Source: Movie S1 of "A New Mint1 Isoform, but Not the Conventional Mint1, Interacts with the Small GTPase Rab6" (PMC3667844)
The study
The authors examine the small GTPase Rab6, a regulator of vesicle trafficking, adaptor proteins of the Mint family, and the amyloid precursor protein (APP), whose cleavage can yield the amyloid-beta peptide of Alzheimer's disease. They use binding assays, fixed-cell staining and live imaging.

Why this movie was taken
It is the live-imaging part of the localization work. CV1 cells (monkey kidney line) were co-transfected with DsRed monomer-tagged Rab6B Q72L (red; a constitutively active mutant of the neuronal Rab6 isoform) and EGFP-tagged APP 695 (green), and imaged 18 h later at 37°C on a Zeiss LSM5 live inverted microscope. Both proteins are overexpressed. Green and red were recorded one after the other at each time point. Three panels side by side: two greyscale channels and, at right, a red/green merge. Panels are unlabelled; by comparison with the merge, left is probably the green channel (APP) and middle the red (Rab6B). Frame interval, duration and scale are not stated.

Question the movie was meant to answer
Where are the Rab6B and APP signals relative to each other in a living cell, and what do they do over time?

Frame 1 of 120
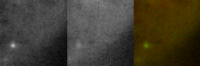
The field covers the thin margin of a CV1 cell, where the haze of both proteins falls away toward the cell-free side, and it shows membrane traffic on the scale of single carriers. APP is a transmembrane protein, so it has to travel in membrane: it is made in the ER, passes through the Golgi and leaves in vesicles or tubules that motors carry along microtubules. In other work most post-Golgi carriers bear Rab6, which acts with the docking factor ELKS at the cell surface (PMC6605799), while kinesins and dynein move them in opposite directions (PMC7710357). The Q72L mutation hinders GTP hydrolysis, so this Rab6B should stay active and membrane-bound for longer. The movie asks whether the two proteins ride on the same carrier and stay together as it moves.

At the start, APP is concentrated in one bright, compact spot, probably a single carrier or a small cluster, with a second, fainter one further along the margin and no deeper in the cell. Rab6B is weakly enriched at the same place as the bright spot, against a strong diffuse pool that is probably overexpressed cytosolic protein plus out-of-focus membrane. Rab6B may therefore share this carrier, but one frame cannot rule out chance overlap or bleed-through, and APP also reaches endosomes and lysosomes (PMC4237969), so the carrier's identity is open. Joint movement would argue against chance; a differing Rab6B-to-APP ratio between carriers would argue against bleed-through.

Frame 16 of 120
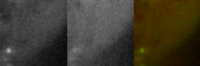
The APP carrier makes a short move and then nearly stalls, and the Rab6B enrichment goes with it. Most of the displacement, about one carrier width, comes by frame 4; afterwards the carrier mainly pauses or creeps, with small wobbles. The fainter APP spot stays roughly in place while the bright one closes on it, so the carrier moved within the cell rather than drifting with it. The path runs roughly along the cell margin, not out to it, and fits a brief motor-driven run followed by tethering or a stalled motor, although no microtubules are labelled and free diffusion is not excluded. At frame 16 another APP spot shows at the edge of the field, behind the faint one.

Shared movement makes chance overlap less likely and fits both proteins riding on one membrane, but bleed-through would move too. The fainter spot is more telling: over frames 1-10 its APP is about a fifth of the bright carrier's, yet its Rab6B is nearly as strong. Simple bleed-through should scale with APP, so Rab6B is probably truly enriched there. Rab6B on the bright carrier holds a nearly constant strength, dipping only slightly at frame 16, so it shows no sign of leaving. It lies slightly to one side of APP even during the stall, which suggests a fixed channel misalignment.

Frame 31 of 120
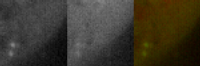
The APP carrier leaves its pause and makes another short run roughly parallel to the cell margin, nearly all of it by frame 19. It then stalls, slips back slightly at frames 24-28 and partly recovers. The earlier arrest was therefore a pause, not final tethering. Stop-and-go movement with reversals is typical of cargo carrying opposing motors, which in a reconstituted system pause in a tug-of-war and then reverse (PMC10662051), but no motor is visible here.

A second APP carrier enters from the edge of the field at frames 16-18, along the margin behind the first. It advances until about frame 24, pauses to frame 28, then advances again by frame 31 and closes much of the gap. The similar headings suggest a shared microtubule or bundle. It is not the earlier faint spot, since both were present at frame 16; that spot is lost from view as the newcomer passes close by.

Faint Rab6B enrichment persists near the leader throughout and accompanies the follower from frame 18, though barely detectable during its pause. The leader's APP peak falls by nearly half, with an abrupt step during the run at frame 19. The cell's diffuse APP fades by less than a tenth over the interval, so defocus or motion explains this better than bleaching. Its Rab6B dims much less steeply than APP. The carriers have not merged.

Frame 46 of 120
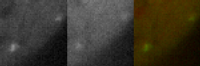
The two APP carriers move back and forth and then meet, while a third carrier runs along the cell edge. The follower reverses away from the leader until about frames 37-38, then turns and closes in by frame 46 as the leader slips back after frame 41. This suggests bidirectional transport, probably alternating motor engagement. Their APP signals now touch in one elongated patch, which could mean docking, fusion or simply unresolved overlap.

The third carrier, absent at frame 37, emerges at the margin at frame 38 and travels along it in fast steps, hesitating at frames 41-42 and slowing at frames 45-46, as expected of motor-driven transport on a peripheral microtubule. It may have come into focus rather than just formed. Rab6B follows it from frame 39 and is about twice as strong for its APP as on the other two carriers. That weakens simple bleed-through and supports a shared membrane. Rab6B sits slightly ahead of APP. Part of this is the fixed misalignment seen on the stalled carrier, but the offset grows along the direction of travel, as expected when the channels are recorded in sequence.

The margin itself has drawn inward by most of a carrier's width since the start. This could be slow retraction, thinning or a focus change, and it is much slower than the carriers.

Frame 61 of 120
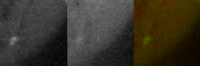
The two APP carriers look docked or closely crowded rather than fused. Their signals are two-lobed at frame 49, collapse into one compact spot at frames 51-53, then resolve into two lobes again by frames 56-61, on a more tilted axis. Two membranes passing over or around each other would explain this best, though a single dumbbell-shaped or tubulating carrier is possible. The pair shifts slowly together, more than the margin recedes, as on a shared track. Rab6B stays detectable beside the pair throughout. It is clearest at frames 50-55, while the APP signals overlap, and weaker once they resolve, so it rises and falls with APP and no loss from the membrane is shown.

The third carrier creeps at frames 46-53, then runs along the margin and leaves the field by about frame 61, so its disappearance is not evidence of exocytosis. Rab6B stays with it through near-pause and run at an unchanged proportion of its APP, about one and a half times that at the pair or more, strengthening the case for a shared membrane. The Rab6B-APP offset persists during the near-pause and is similar at the pair, so a fixed misalignment contributes; it widens again as the carrier speeds up, as sequential recording predicts.

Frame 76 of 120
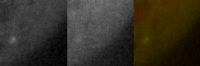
The two APP carriers pull apart and come back together, so they were docked or crowded, not fused, and a single stable dumbbell-shaped carrier is now unlikely. The carrier nearer the margin moves off first, opening a gap of more than two carrier widths by frame 65. Its partner then follows the same way at frames 66-68 and narrows the gap, which widens again to the same extent at frame 71 before both return faster and nearly merge by frame 76. This staggered but partly shared motion suggests bidirectional transport on one microtubule, or perhaps a flexing microtubule or an elastic tether; no thread of APP reliably joins them. Each signal dims while apart, probably through defocus, and the brighter patch at frame 76 is at least partly overlap.

Rab6B is visible near the upper carrier until about frame 65, falls close to background during the rest of the separation, and returns weakly at frame 76. It weakens roughly in proportion to APP, so loss of Rab6B is not shown. A brighter Rab6B structure lies at the inner border of the field from about frame 62 to 75, strongest at frames 66-70, and a fainter, stationary Rab6B patch appears deeper in the cell from about frame 68. Neither has matching APP, so Rab6B also marks membranes with little APP, which bleed-through from APP cannot explain.

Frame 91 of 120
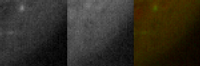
The two APP carriers finally part company, which further supports two separate membranes. Their signals coincide by frame 79 and advance together, then separate from frame 81 as the brighter one runs obliquely inward, away from the receding margin. It moves fastest at frames 80-84, by about a carrier's width per frame, nearly halts through frame 90 and moves again by frame 91. That sustained, directed path is best explained by motor transport on a microtubule, while its partner, left nearly in place, has probably lost motor engagement or become tethered. Their overlap hides which of the original pair departed.

Rab6B is visible beside the merged pair at frames 78-80 and follows the departing carrier through frame 84, slightly ahead of APP as before, so it may share that membrane. It is then intermittent in single frames, but it remains detectable over frames 85-91 taken together, at about the same proportion of APP. The Rab6B spot at frame 89 lies away from APP and is separate. The stalled carrier's Rab6B is at the limit of detection, no weaker than its dim APP would predict, so absence cannot be claimed. A proportion that stays fixed across bright and dim carriers fits a constant makeup, but is also what bleed-through would give. The stalled carrier's APP fades, probably mainly by defocus, which does not establish exocytosis; its sideways spread at frame 91 is a single-frame change too weak to call tubulation.

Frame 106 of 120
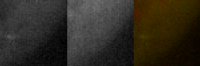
The two APP carriers now behave independently: one leaves and the other stays parked. The brighter carrier reaches the inner border of the field at frame 92, reappears about two carrier widths back at frame 93, and is gone from there by frame 94. So fast a reversal may mean a second carrier was involved. Faint APP and Rab6B signals lie at the field border ahead of its path at frames 95-96. It probably ran out of view, perhaps still carrying Rab6B, so its loss is not evidence of exocytosis.

The remaining carrier barely moves through frame 103, consistent with tethering, absent motor engagement or balanced opposing motors. Between frames 103 and 104 it steps back by most of its own width, opposite to the other's departure, and it holds there through frame 106, so its restraint has given way at least briefly. Its sideways spread at frame 91 had become more compact by frame 93, so that was not lasting tubulation or fusion with the surface. No clear Rab6B marks it in any single frame; only a weak trace emerges when frames are combined, as expected if Rab6B is proportional to its dim APP, so its absence is not shown.

Deeper in the cell, a stationary Rab6B enrichment persists without matching APP, again showing that the overlap is only partial.

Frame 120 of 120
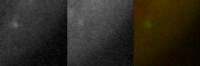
The parked APP carrier resumes directed travel, so its arrest was another reversible pause. It first continues the short backward shift begun near frame 104, reaching its turning point at frames 109-110, then reverses and runs the other way by about three carrier widths. It moves fastest at frames 114-117, with another step at frames 118-119, heading obliquely inward and away from the margin, the same general way its former partner left. Motors re-engaging a microtubule explain a reversal followed by a sustained run better than random diffusion.

Rab6B is faintly visible beside the carrier at frame 111 and plainly follows it from frame 115, so its earlier apparent absence may have been a detection limit. APP doubles within one frame at frame 116, regaining the brightness of the first carrier at the start, and then falls again. Bleaching cannot reverse like this, so the carrier probably moved through focus. Rab6B brightens in the same proportion, so fresh recruitment is not shown and bleed-through is hard to exclude here. At frame 120 APP dims and spreads, with Rab6B slightly ahead, which fits defocus or motion and does not establish fusion.

The deeper Rab6B patch still lacks matching APP. The margin has drawn in by about one and a half carrier widths over the movie while this patch stayed put, so the edge probably retracted or thinned, unless focus drifted. Overall, Rab6B and APP appear to share some moving carriers, but their overlap is partial, and the movie does not show that Rab6B drives the transport.

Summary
APP is a membrane protein, so it travels in carriers, which motors typically haul along microtubules. In other work most post-Golgi carriers bear Rab6 (PMC6605799), and kinesin and dynein move Rab6 vesicles in opposite directions (PMC7710357). In this thin margin of a CV1 cell, a few APP carriers alternate short runs, pauses and reversals. One moves briefly by frame 4, pauses, and runs again by frame 19, while a second enters behind it at frames 16-18. The two meet by frame 46, overlap at frames 51-53, separate most widely at frames 65 and 71, and rejoin by frames 76-79. One departs from frame 81 and is gone by frame 94. The other stays parked to frame 103, shifts back until frames 109-110, then reverses and runs inward. A third carrier emerges at the cell edge at frame 38, runs along it with hesitations and leaves by about frame 61. Rab6B faintly accompanies these carriers. The margin slowly recedes by about one and a half carrier widths. Motors and microtubules are inferred, and no fusion or exocytosis is established. The frame interval is unknown, so speeds cannot be given.

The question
The movie answers partly. Rab6B and APP signals overlap and move together on every well-resolved carrier. On most of them Rab6B is a nearly fixed proportion of APP, whether the carrier is bright, dim, paused or running, which fits a constant makeup but is also what bleed-through would give. Two carriers break that rule: the faint spot at frames 1-10, with roughly three to four times as much Rab6B for its APP, and the edge carrier at frames 39-56, with about twice as much. They are the strongest evidence for a shared membrane, and the edge carrier keeps its Rab6B through near-pause and run. Overlap is incomplete in the other direction: Rab6B marks structures without APP at the field border (about frames 62-75) and deeper in the cell (from about frame 68 to the end). Rab6B that seems missing from dim APP carriers, as at frames 66-75 and 82-110, is at the detection limit, so its absence is not shown. High diffuse background, sequential recording, a fixed channel misalignment and overexpression limit certainty. Shared movement shows neither direct binding nor that Rab6B drives transport.

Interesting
First, APP carriers stop, reverse and restart, along the margin early on and obliquely inward later. Opposing motors, which can pause and reverse a vesicle without a regulator in a reconstituted system (PMC10662051), or temporary tethers could explain this. Because APP also reaches lysosomes from the Golgi (PMC4237969), some of these carriers may be endosomes or lysosomes rather than secretory vesicles. I am confident of the motion but not its cause. Labelled microtubules, nocodazole, kinesin or dynein inhibition, and endosome and lysosome markers would test it.

Second, two carriers meet and separate repeatedly without evident fusion. They may share a track, be tethered, or pass at different depths. Separation is clear, but physical contact is uncertain. Fast 3D super-resolution imaging, or carriers carrying differently photoconverted APP, would distinguish docking from crowding and detect mixing.

Third, the ratio of Rab6B to APP differs between carriers, and some Rab6B membranes show no detectable APP. This could mean separate cargo classes or stages of carrier maturation. Confidence is moderate for the difference and low for its meaning, given weak signal and possible focus differences between channels. Simultaneous two-colour imaging of endogenously tagged proteins, with single-label controls and Golgi markers, would test it; comparing wild-type and Q72L Rab6B would show whether the mutation alters the pattern.

